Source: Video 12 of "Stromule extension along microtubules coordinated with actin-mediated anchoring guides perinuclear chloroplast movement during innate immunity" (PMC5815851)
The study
The authors image leaf epidermal pavement cells of Nicotiana benthamiana by confocal microscopy to study stromules, thin stroma-filled tubes that emanate from chloroplasts, and their relation to microtubules, actin filaments and the nucleus, with and without an immune response.

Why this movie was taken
It belongs to the part on chloroplasts and nuclei during immunity. Transgenic plants express NRIP1-Cerulean (cyan), which marks the chloroplast stroma, so both chloroplast bodies and stromules. Lifeact-TagRFP (magenta) labels actin filaments. The viral effector TMV-p50 is also expressed; in plants carrying the N immune receptor it triggers an immune response. The nucleus has no marker of its own here. Single panel; each frame is a maximum intensity projection of a confocal z-stack, about 38 s apart, 100 time points, about 63 min by the printed clock (h:min:s). The last frame is blank apart from clock and scale bar. Scale bar 5 µm.

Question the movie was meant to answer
How do chloroplast bodies, stromules and actin filaments around a nucleus behave relative to one another over time during an immune response?

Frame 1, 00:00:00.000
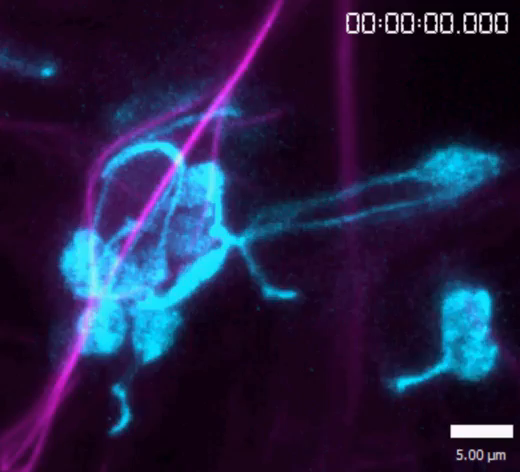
Pavement cells of the leaf epidermis hold a few small chloroplasts in a thin layer of cytoplasm around a large vacuole. These chloroplasts can extend stromules, stroma-filled tubes bounded by the envelope. In other work, immune signalling increases stromules and gathers chloroplasts around the nucleus, perhaps easing the passage of defence signals such as hydrogen peroxide or NRIP1 itself (PMC7209948). Microtubules are thought to guide stromule extension, while actin gives anchor points and carries organelles. With TMV-p50 present to trigger the N receptor, the movie asks whether stromules, actin and chloroplast bodies move together around a nucleus.

The cell already appears to be in a responding state. NRIP1-Cerulean shows several chloroplast bodies packed together, with stromules arching around a dimmer rounded space. Fine Lifeact filaments close around this space as an oval cage about 11 µm wide, and a diffuse Lifeact haze fills it, so it is probably the unlabelled nucleus. A thick actin bundle crosses the cage, and the arching stromules run just inside its fine filaments, though a projection cannot prove contact. One outlying chloroplast is joined to the cluster's edge by two long, thin tubes, apparently its own stromules; a lone chloroplast has a short stromule pointing obliquely past the cluster. A single frame cannot show whether these tubes pull, anchor or merely lie there.

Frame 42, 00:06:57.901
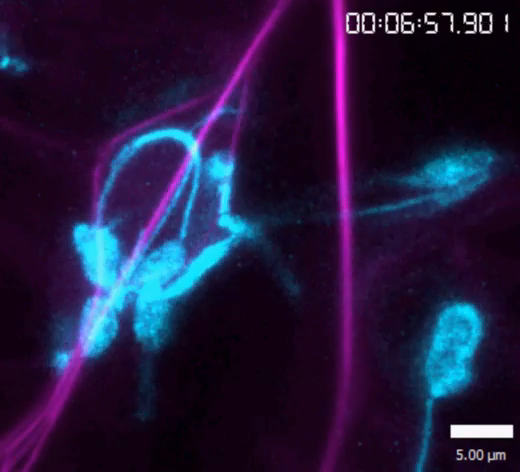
Stromules and bodies are remodelling both at the nucleus and away from it, while the actin cage around the probable nucleus keeps its shape. At the cage's edge facing the outlying chloroplast, one body loses most of its breadth and is left as a bead on a narrow tube by about 05:41; stroma may have moved elsewhere or out of the imaged depth. The inner body's stromule parts from the body's peak at about 04:25, swings sideways and lies against it again by 06:57.

The lone chloroplast's short stromule forks at its tip by 04:25. Within about 76 s it is replaced by a thin, straight tube that runs past the cluster and out of view, at least 3 µm longer. The body turns and narrows in line with it, as expected if the tube is under tension. At the cluster's free edge, another stromule straightens and lengthens past a persistent bend for nearly four minutes, then shortens. Such sharp bends and switches suggest travel along microtubules, which are unlabelled here; no Lifeact filament follows either tube.

The arching stromules persist and shift about 1 µm together with the crossing actin bundle, one tube running along it, so stromules, actin and probably the nucleus seem mechanically coupled. The tubes to the outlying chloroplast fade, but a focus change could explain this, since a neighbouring actin bundle sharpens meanwhile.

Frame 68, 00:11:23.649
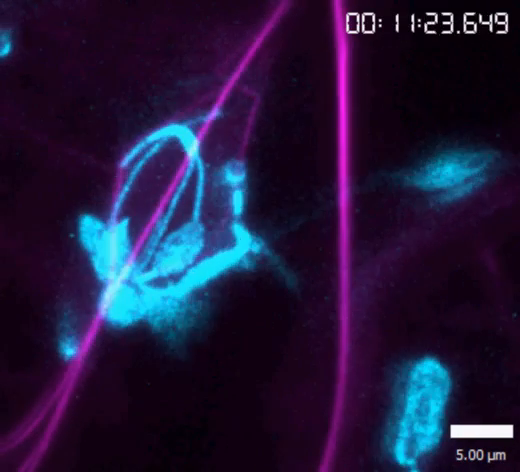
The lone chloroplast is now travelling in the direction its stromule points. Its body advances about 5 µm at roughly 1.5 µm/min, tapering into the tube, then slows and slips back about 0.5 µm. The path runs past the nuclear cluster, with its distance from the cluster almost unchanged, so this is neither recruitment nor flight. It fits pulling through an anchored stromule, and no Lifeact filament runs alongside. However, motors or cytoplasmic flow could carry body and tube together, and the tip is out of view.

Around the probable nucleus, chloroplast bodies draw inward. One moves about 2 µm until it meets the end of an arching stromule, and the lower pair closes up against the cluster. The arch resolves into at least two stromules, one ending beside a fine actin filament.

The actin cage itself begins to shift toward the outlying chloroplast. Its filament on the far side moves about 1.5 µm inward, and on the near side a stromule, now more clearly beaded, and a kinked actin filament at its tip shift about 1 µm. The thick bundle barely moves, so my earlier coupling idea applies better to fine actin than to that bundle. The outlying chloroplast's tubes fade as its body blurs, so retraction is unproven.

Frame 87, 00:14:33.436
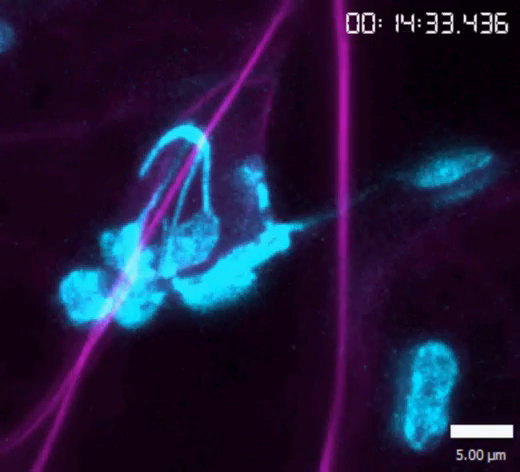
The probable nucleus is moving toward the outlying chloroplast, sliding past the thick actin bundle and taking its chloroplasts along. The Lifeact haze that fills the pocket advances nearly 2 µm on its leading side, and the cage filament on the trailing side closes up by almost 3 µm toward the thick bundle, which stays nearly still. Arching stromules, inner bodies, the beaded stromule and its kinked actin filament move about 1–1.5 µm the same way, as structures attached to a moving nucleus would. One arching tube straightens as the body at its base moves inward.

The group also gains a member. A body that was barely visible beside the thick bundle comes fully into view between 13:17 and 13:55, then touches the group. It may have been carried along the bundle, though it could also have risen into the imaged volume.

At the leading edge, a side stromule shortens to a stub within about 76 s. A tube to the outlying chloroplast sharpens again, so its fading was not full retraction; whether it pulls the group is unclear.

The lone chloroplast backs up about 1 µm and its visible stromule shrinks to a small bead, then disappears, as if a tether had been released. Its earlier advance was therefore not sustained.

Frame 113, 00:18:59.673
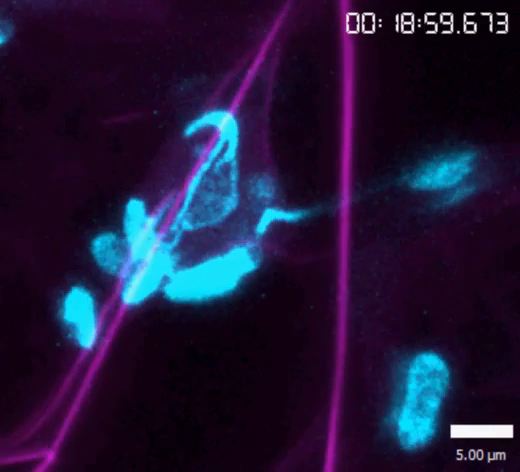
The probable nucleus keeps crossing the thick actin bundle toward the outlying chloroplast, while its chloroplasts rearrange on it. The Lifeact haze advances a further 1.5 µm or so, and the trailing filament of the actin cage now lies against the thick bundle. The inner chloroplast body travels about 4 µm along its own stromule toward the arch, mostly after 15:49 at roughly 1 µm/min. It tapers into the tube, whose visible length falls from about 5–6 to 3 µm. This fits a body drawn up by a shortening, anchored stromule, and exceeds what the nuclear shift alone would give. The anchor is not fixed, though: the arch's bend moves nearly 3 µm the same way along the bundle while its free hook shortens, so motors or nuclear movement could add to it.

At the lower edge, bodies separate. One leaves the cluster by 15:49 and lies beside the bundle, while the largest rounds back from its tapered end. A kinked tube stays behind, still leading toward the outlying chloroplast, which barely moves. By 18:59 a faint Lifeact filament reaches from the nuclear edge toward the second thick bundle, 1–2 µm from this tube. The tube may have been touching or overlapping the large body rather than pulling it, although the link could have broken or left the imaged volume.

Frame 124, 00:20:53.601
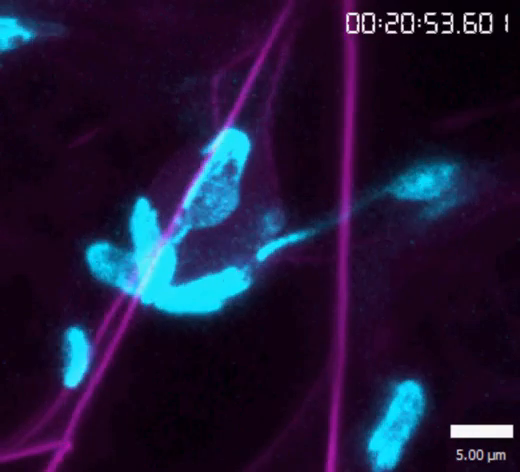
The stromule linking the outlying chloroplast to the nuclear group now looks loaded. By 20:15 its kink opens out, and a faint thread can be followed to the outlying body, which tapers into it and moves about 1.5 µm toward the group. The large body meanwhile shifts the other way, and the tube's near end follows it. I had doubted that this tube pulls, but these matched movements revive the idea, although a small gap at the large body leaves attachment unproven. A faint Lifeact filament runs from the nuclear edge to the second thick bundle, roughly parallel to the tube and 1–2 µm from it, so actin is also available along this path. The haze that marks the probable nucleus has stopped advancing, so the nucleus is not what closes the distance now.

The inner chloroplast probably retracts its stromule: the arch comes down about 1.5 µm toward a nearly stationary body, its free hook shortens sharply and the cap thickens. A fine actin filament appears beside it, perhaps by coming into focus.

The departed body moves about 3 µm further from the group beside the actin bundle, and the lone chloroplast travels similarly far with no stromule visible. At roughly 1.5 µm/min, both match its earlier advance, so stromule pulling is not needed to explain that speed.

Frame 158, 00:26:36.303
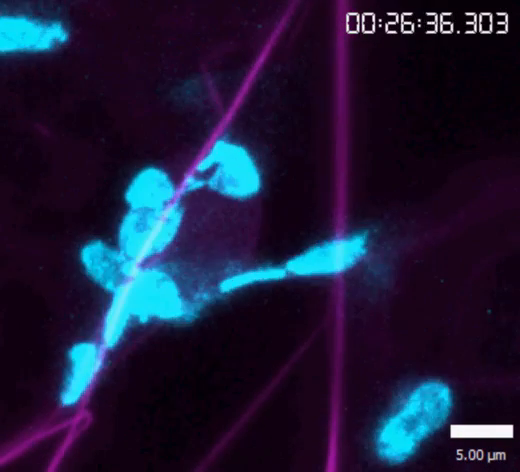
The outlying chloroplast is being brought to the nucleus, apparently by its own stromule. Its body advances about 10 µm, crossing the second thick actin bundle, while the visible tube shortens from roughly 11 to 4 µm by 24:42. Until 23:26 the tube's near end stays within about 1 µm beside the Lifeact haze that probably outlines the nucleus, while the body covers about 2–3 µm/min. This is what reeling in on an anchored tip would look like. However, from 22:08 the tube lies within 1 µm of the faint Lifeact filament that runs from the nuclear edge to the second bundle, so motors on that actin, or streaming, could move the body along the same path.

Afterwards the tip itself slides 3–4 µm inward and the body follows more slowly. The haze's edge retreats about 2 µm the same way, so the anchor probably moves with the nucleus as well as slipping.

The large body recedes from that tip, widening the gap, so my idea that it shares the tension now looks weak. It instead extends a tail along the first actin bundle, toward a chloroplast that has reappeared there, perhaps the departed one returning. The inner chloroplast compacts as its bundle-hugging limb shortens, leaving a small hook at the actin that may still hold it.

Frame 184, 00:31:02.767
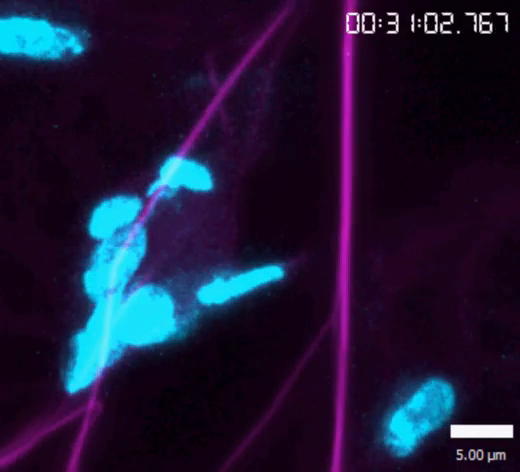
The outlying chloroplast finishes drawing in its stromule and settles at the nuclear edge. Until 27:52 the stromule's leading tip stays almost still while the tube shortens from about 5 µm to a bead, which merges with the body by 28:30. The body's rear meanwhile advances fastest, at nearly 3 µm/min between 27:14 and 28:30, then slows to under 1 µm/min. This strengthens the anchored-tip idea, although a faint Lifeact strand trails from its rear, so actin could also guide it.

The nucleus and its chloroplasts move about 2–3 µm away from the second bundle, which hardly shifts, so this is not whole-field drift. The first bundle now bends where the chloroplasts grip it. My earlier view that it was only weakly coupled needs revising, though what pulls on what is unclear.

The inner chloroplast closes onto this bundle, keeping its hook there. Below, the chloroplast along the bundle rejoins the cluster, so gathering now outweighs separation.

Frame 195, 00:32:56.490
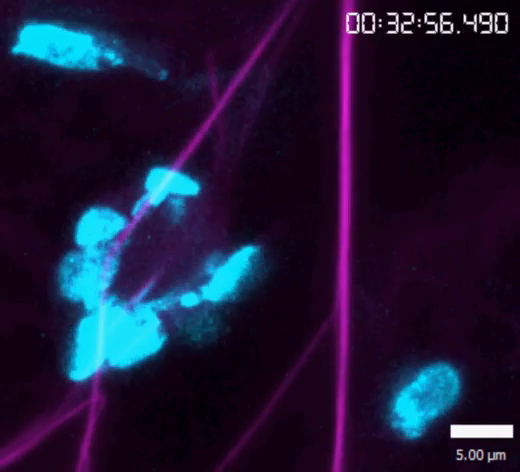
The outlying chloroplast has not settled as I wrote: it is re-forming a thin stromal link along the nuclear edge. By 31:40 it swings to a steeper angle; by 32:18 its leading end pinches into a bead, which then lies about 1.5 µm closer to the large body, with a faint strand reaching toward it. The rear comes in nearly 3 µm as the body shortens, so the held tip seems to lead again, but neither its attachment nor fusion with the neighbour can be judged.

The group shifts about another 1–1.5 µm, and the first actin bundle bows further while the second stays put. The nucleus probably presses into this bundle, or chloroplasts pull on it. A short Lifeact filament overlapping NRIP1 signal sharpens in the nuclear pocket, perhaps a stromule on actin.

Beyond the bundle, another chloroplast jumps about 3 µm inward after 32:18, faster than earlier advances. A faint bead-tipped stromule precedes it toward the bundle, but appears only with the jump, so pulling is unproven.

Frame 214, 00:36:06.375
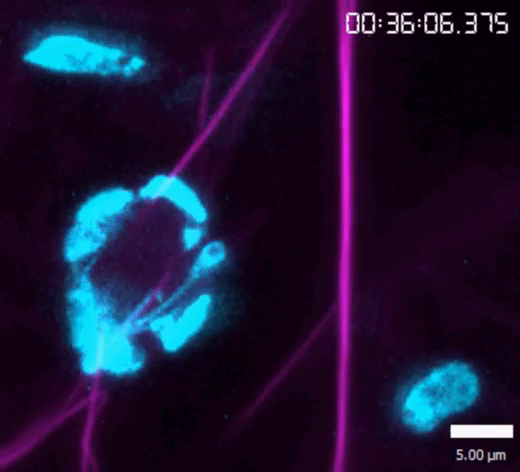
The chloroplasts now wrap the probable nucleus, forming a nearly closed ring around a pocket roughly 9–10 µm across. The Lifeact haze inside moves another 1–1.5 µm away from the second bundle and rounds into an oval, so the nucleus may be turning or settling as the chloroplasts come to lie edge-on around it. The upper chloroplast releases its hook from the first actin bundle by 35:28 and bends along the nuclear edge, and the bodies opposite it become a crescent by 36:06. That bundle dims, and its middle stretch disappears by 36:06; movement in depth cannot be told apart from actin breakdown.

The former outlying chloroplast slips about 5 µm toward the large body, fastest between 34:50 and 35:28. It uncovers a long, thin stromal tube whose hollow-looking swollen tip stays within about 0.5 µm. This tip seems anchored independently of the body. The tube runs nearly parallel to a fine Lifeact filament, which could support it. The link I described as re-formed by that chloroplast may therefore have belonged partly to a separate, overlapping stromule.

Beyond the bundle, the other chloroplast loses its bead-tipped stromule by 33:34, lunges about 2 µm with a broader, dim extension at 34:50, then stalls 8–9 µm short of the ring.

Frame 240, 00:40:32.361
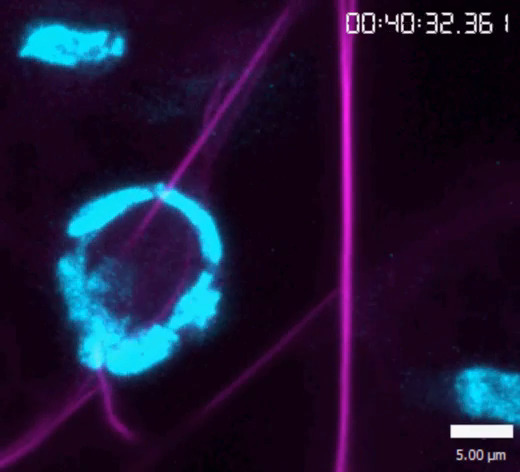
The chloroplasts are closing the gaps around the probable nucleus. By 36:44 the two upper bodies meet at the first actin bundle, then thin into crescents, the arching one stretching about 3.5 µm further around the edge. The former outlying chloroplast slides to the large body by 37:22, leaving no clear boundary.

The free swollen tip also joins this ring. It fills in and thickens in place beside the arch's end, and after 39:16 the tube toward the large body is gone, replaced by a knobbly body. Rather than just an anchored tip, as I suggested, the swelling may be a small chloroplast body retracting its own stromule. The fine Lifeact filament curves along the same nuclear edge and outlasts the tube, so it could guide or hold chloroplasts there.

The first actin bundle no longer spans the cluster. Its arm below the ring, which had run out of view, comes in between 36:44 and 37:22 as a thick, curled rod with a free-looking end. The stretch across the pocket regains only 1–2 µm at its upper end. Severing or release of the bundle at the nucleus is thus at least as likely as a focus change. Two chloroplasts outside the ring recede, the lone one by about 1 µm/min, so not every nearby chloroplast is recruited.

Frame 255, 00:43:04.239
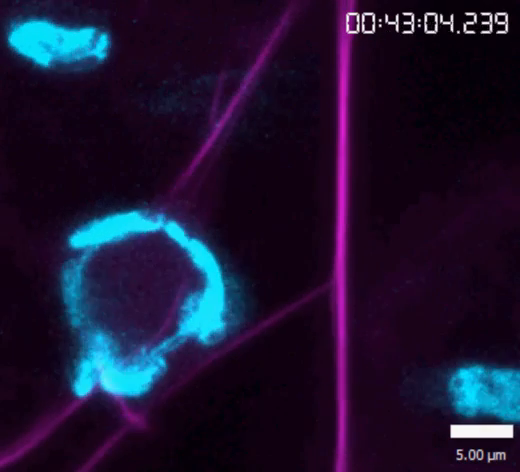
The nucleus and its chloroplast ring are probably moving together again, mostly after 41:48, away from where the first actin bundle enters. The upper chloroplasts and the Lifeact haze inside the ring shift 1.5–2 µm and the lower large body about 1.5 µm, while the second bundle hardly moves. The bundle's stretch across the pocket, the dim stromal patch inside and the side body all fade by 43:04, so tilt or movement in depth probably contributes.

The ring stretches without coming apart. The knobbly body separates from the large body, and by 42:26 a thin stromal strand bridges the nearly 3 µm gap. I called the tube there gone; it may only have been hidden between touching bodies, though a new stromule is possible. The crescent meanwhile closes onto the knobbly body; whether their envelopes stay separate cannot be seen.

Ahead of the ring, a filament branching from the second bundle grows back into view and by 41:48 meets the free arm of the first bundle, which then looks shorter as the chloroplasts approach and cover it. Actin could be pulling the ring or merely being pushed.

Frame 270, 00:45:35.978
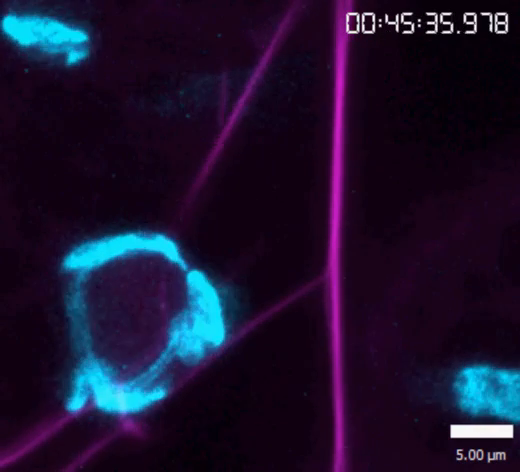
The nucleus and its chloroplast ring keep moving the same way, while the ring changes shape around the probable nucleus. The upper chloroplast advances nearly 2 µm and the lower body about 1 µm, so the pocket narrows from roughly 9 to 7 µm. The Lifeact haze inside keeps nearly the same area, about 65 µm², so the nucleus is probably being reshaped or tilted rather than squeezed smaller.

The boundary between the two upper bodies also shifts. The crescent compacts, mainly between 44:20 and 44:58, leaving a thin stromal neck to the upper chloroplast, which takes in the short segment between them. That segment may have been a stromule of either body, so fusion is not shown. On the opposite side, the stromal strand persists and lengthens, now appearing as parallel lines, perhaps two tubes or one tube's edges.

The second actin bundle shifts and bows about 0.5 µm toward the ring where its branch leaves. This suggests tension in the branch, favouring actin pulling or anchoring over simply being pushed, although its attachment to the ring is unproven. The chloroplast beyond the first bundle, left behind by the ring, recedes about 2 µm more, and the lone chloroplast stays at the edge of view.

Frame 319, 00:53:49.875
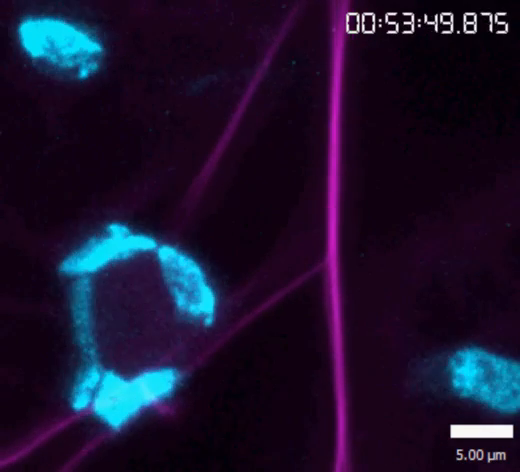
The chloroplast ring around the probable nucleus opens on one side as the knobbly body moves from the crescent to the large body. It moves along the connecting stromal strand, covering about 4 µm, mostly between 46:51 and 49:24. The strand shortens, the body draws out into lobes at 48:08, and by 50:40 it has rounded up against the large body, with no boundary visible. This fits retraction of a stromule held at the large body, although the nearby actin branch could also carry it. The clean departure suggests that the knobbly body and crescent were touching rather than fused.

The crescent first extends thinly toward the upper chloroplast, then broadens and withdraws its lower end, leaving a gap of about 5 µm. My description of a ring that stretches without coming apart therefore no longer holds. Opposite the gap, a long, dim stromal band persists. The nucleus's overall drift has largely stopped, and the second bundle keeps its slight bend, so steady tension in the branch remains possible.

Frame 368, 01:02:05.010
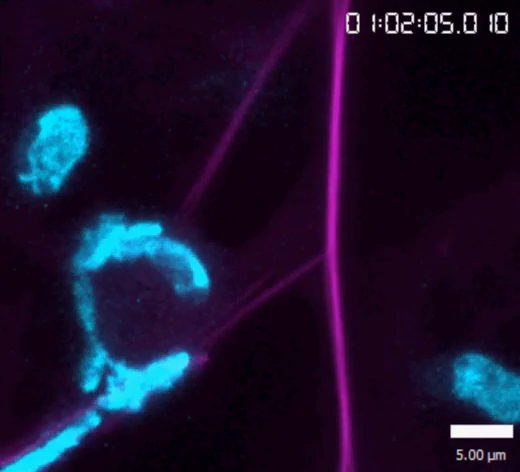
Chloroplasts are again gathering at the probable nucleus, while the ring already there stays open. A chloroplast apart from the ring, beyond its upper bodies, mostly turns in place until 59:32, then travels about 9 µm by 62:05 at roughly 3.5 µm/min, ending 4–5 µm from the nearest ring body. Its leading end narrows, then carries short, finger-like stromules, but none visibly reaches the ring and no Lifeact filament runs alongside. Stromule pulling is therefore unsupported here; streaming or unseen tracks could carry it.

Actin at the ring's lower edge is also rearranging. From about 59:00 the free arm of the first bundle swings round, and by 61:26 it lies along the branch from the second bundle, as if zipped onto it. The large body straightens along the same line and briefly puts out a short stromule. Between 61:26 and 62:05 a very elongated stromal body appears along the actin there, its tip nearly touching the large body. With nearly 10 µm in view within a single 38 s step, it probably arrived by fast myosin-driven transport or streaming, though it could have risen into focus.

The crescent closes its notch with the upper chloroplast and thins to a hook, and the dim stromal band narrows along the nuclear edge. The gap stays near 5 µm, so recruitment has not sealed the ring.

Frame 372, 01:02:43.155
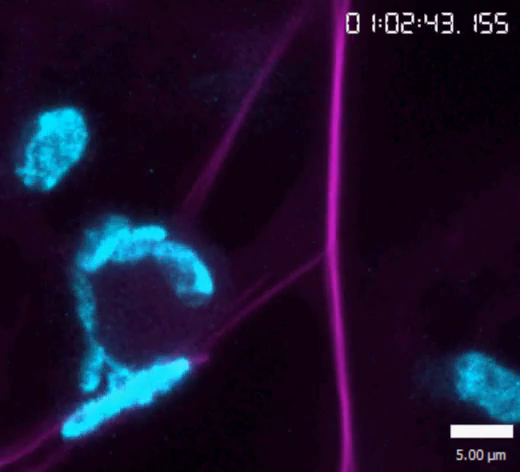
Another chloroplast is delivered to the nuclear cluster along actin. The elongated body slides up the bundle until it lies against or over the large body; its rear, out of view before, now sits at the cluster's edge, at least 5 µm further along. That is 8 µm/min or more, several times faster than the stromule-associated advances, and it leaves bare Lifeact strands behind. This makes a rise into focus less likely as the cause and favours myosin-driven transport or streaming along the bundle. The two bodies now share one smooth outline about 11 µm long, which in a projection could be overlap rather than fusion.

The chloroplast above the ring stops advancing and its finger-like stromules shrink to stubs, so its approach has at least paused. The crescent's tip moves only about 0.5 µm and the gap stays near 5 µm. Gathering at the probable nucleus thus continues unevenly, with actin-aligned delivery alongside probable stromule-led movement.

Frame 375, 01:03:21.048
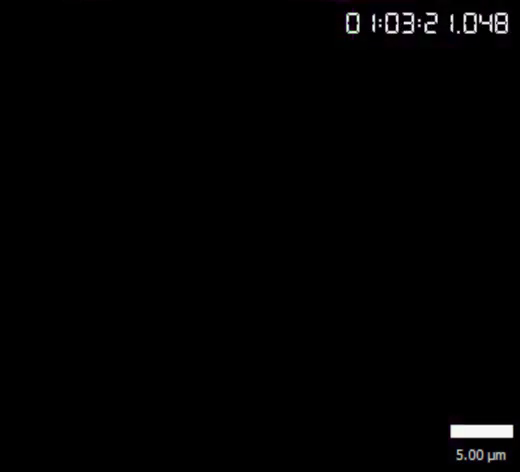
The living cell cannot be followed beyond 01:02:43. NRIP1-Cerulean and Lifeact-TagRFP vanish together between two time points, background included, in a blank closing frame, so this says nothing about chloroplast loss, actin breakdown or cell death.

At last sight, chloroplasts still formed an open ring around the probable nucleus, with a newly delivered body lying along the actin at its lower edge. Over the hour, the gathering was dynamic: bodies arrived, left, changed neighbours and reshaped along the nuclear edge. The best case for stromule-led movement remains the outlying chloroplast, whose body advanced about 10 µm while its stromule shortened and the tip at first held nearly still. Other bodies moved without a visible leading stromule, some along actin, so motors or streaming probably contribute too.

Whether actin anchors the tips, and whether the immune response drives this gathering, would need disruption of actin and a comparison without the N-triggered response.

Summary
Chloroplasts in this pavement cell can reach the nucleus by at least two apparent routes: drawing up on stromules held at their tips, or being carried by motors or streaming, partly along actin. The target moves too. At 00:00 bodies and arching stromules surrounded the probable nucleus, which sat in a cage of fine actin crossed by a thick bundle. Between about 10 and 18 min it slid 4–5 µm past this bundle toward an outlying chloroplast, then from 24 to 37 min moved back about 6 µm. That chloroplast advanced about 10 µm by 26:36 as its stromule shortened, the tip holding nearly still until 23:26, and reached the nuclear edge by about 28:30. The first bundle bowed at the cluster and lost its continuity there (36:06–37:22), while the bodies flattened into a nearly closed ring. The ring moved again from 41:48 to 45:35, then opened by 53:49 as one body moved along a stromal strand to another neighbour. Near 62:43 an elongated body arrived along actin, while another paused nearby. Gathering was dynamic and reversible, not a one-way collapse onto the nucleus.

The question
Partly answered. The three structures move in a related way, but not as one fixed unit. The outlying chloroplast (18:59–28:30) is the best case of a body following a shortening stromule whose tip holds, then slips or rides on the nucleus; a faint actin filament runs within 1–2 µm of that stromule, so actin-based transport is not excluded. Stromules, fine actin and nuclear outline shift together (11:23–18:59), and the first bundle bends at the cluster (31:02–32:56), suggesting coupling. Other bodies travel with no leading stromule, and one leaves the area. Actin anchoring, actual pulling and dependence on immunity remain unproven: the nucleus and microtubules are unlabelled, projections hide depth, and no matched control is shown. A companion recording (Video 9), whose legend names no effector, shows a body following its shortening stromule at a similar 1–1.5 µm/min, so this movement may not need an immune response.

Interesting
1. The nuclear outline moves back and forth with its chloroplasts while the second actin bundle hardly shifts. In unchallenged Arabidopsis, moving nuclei draw stromules out of stationary plastids, and some plastids follow (PMC5498514), so stromules here may be tethers to a mobile nucleus as much as tow ropes. Confidence is moderate for co-movement, low for cause. Test: label the nuclear envelope, then cut stromules or perinuclear actin with a laser.

2. Stromule-associated advances ran at about 1–3 µm/min, whereas the late body slid along actin at 8 µm/min or more (62:43), just after the first bundle's free arm swung into line with another actin strand. This may mean separate mechanisms, although only one fast arrival is clear, an advance without a leading stromule reached 3.5 µm/min, and streaming could explain both. Test: faster imaging with myosin inhibition, actin or microtubule disruption, and tracer particles for streaming.

3. A faint, even NRIP1-Cerulean signal fills the nuclear pocket and drops off sharply outside the ring. NRIP1 is reported in the nucleus when p50 is present (PMC5498514), so this could be a nuclear pool, but blurred chloroplasts above or below could also give it. Confidence is low. Test: a nuclear marker with single optical sections, with and without p50.

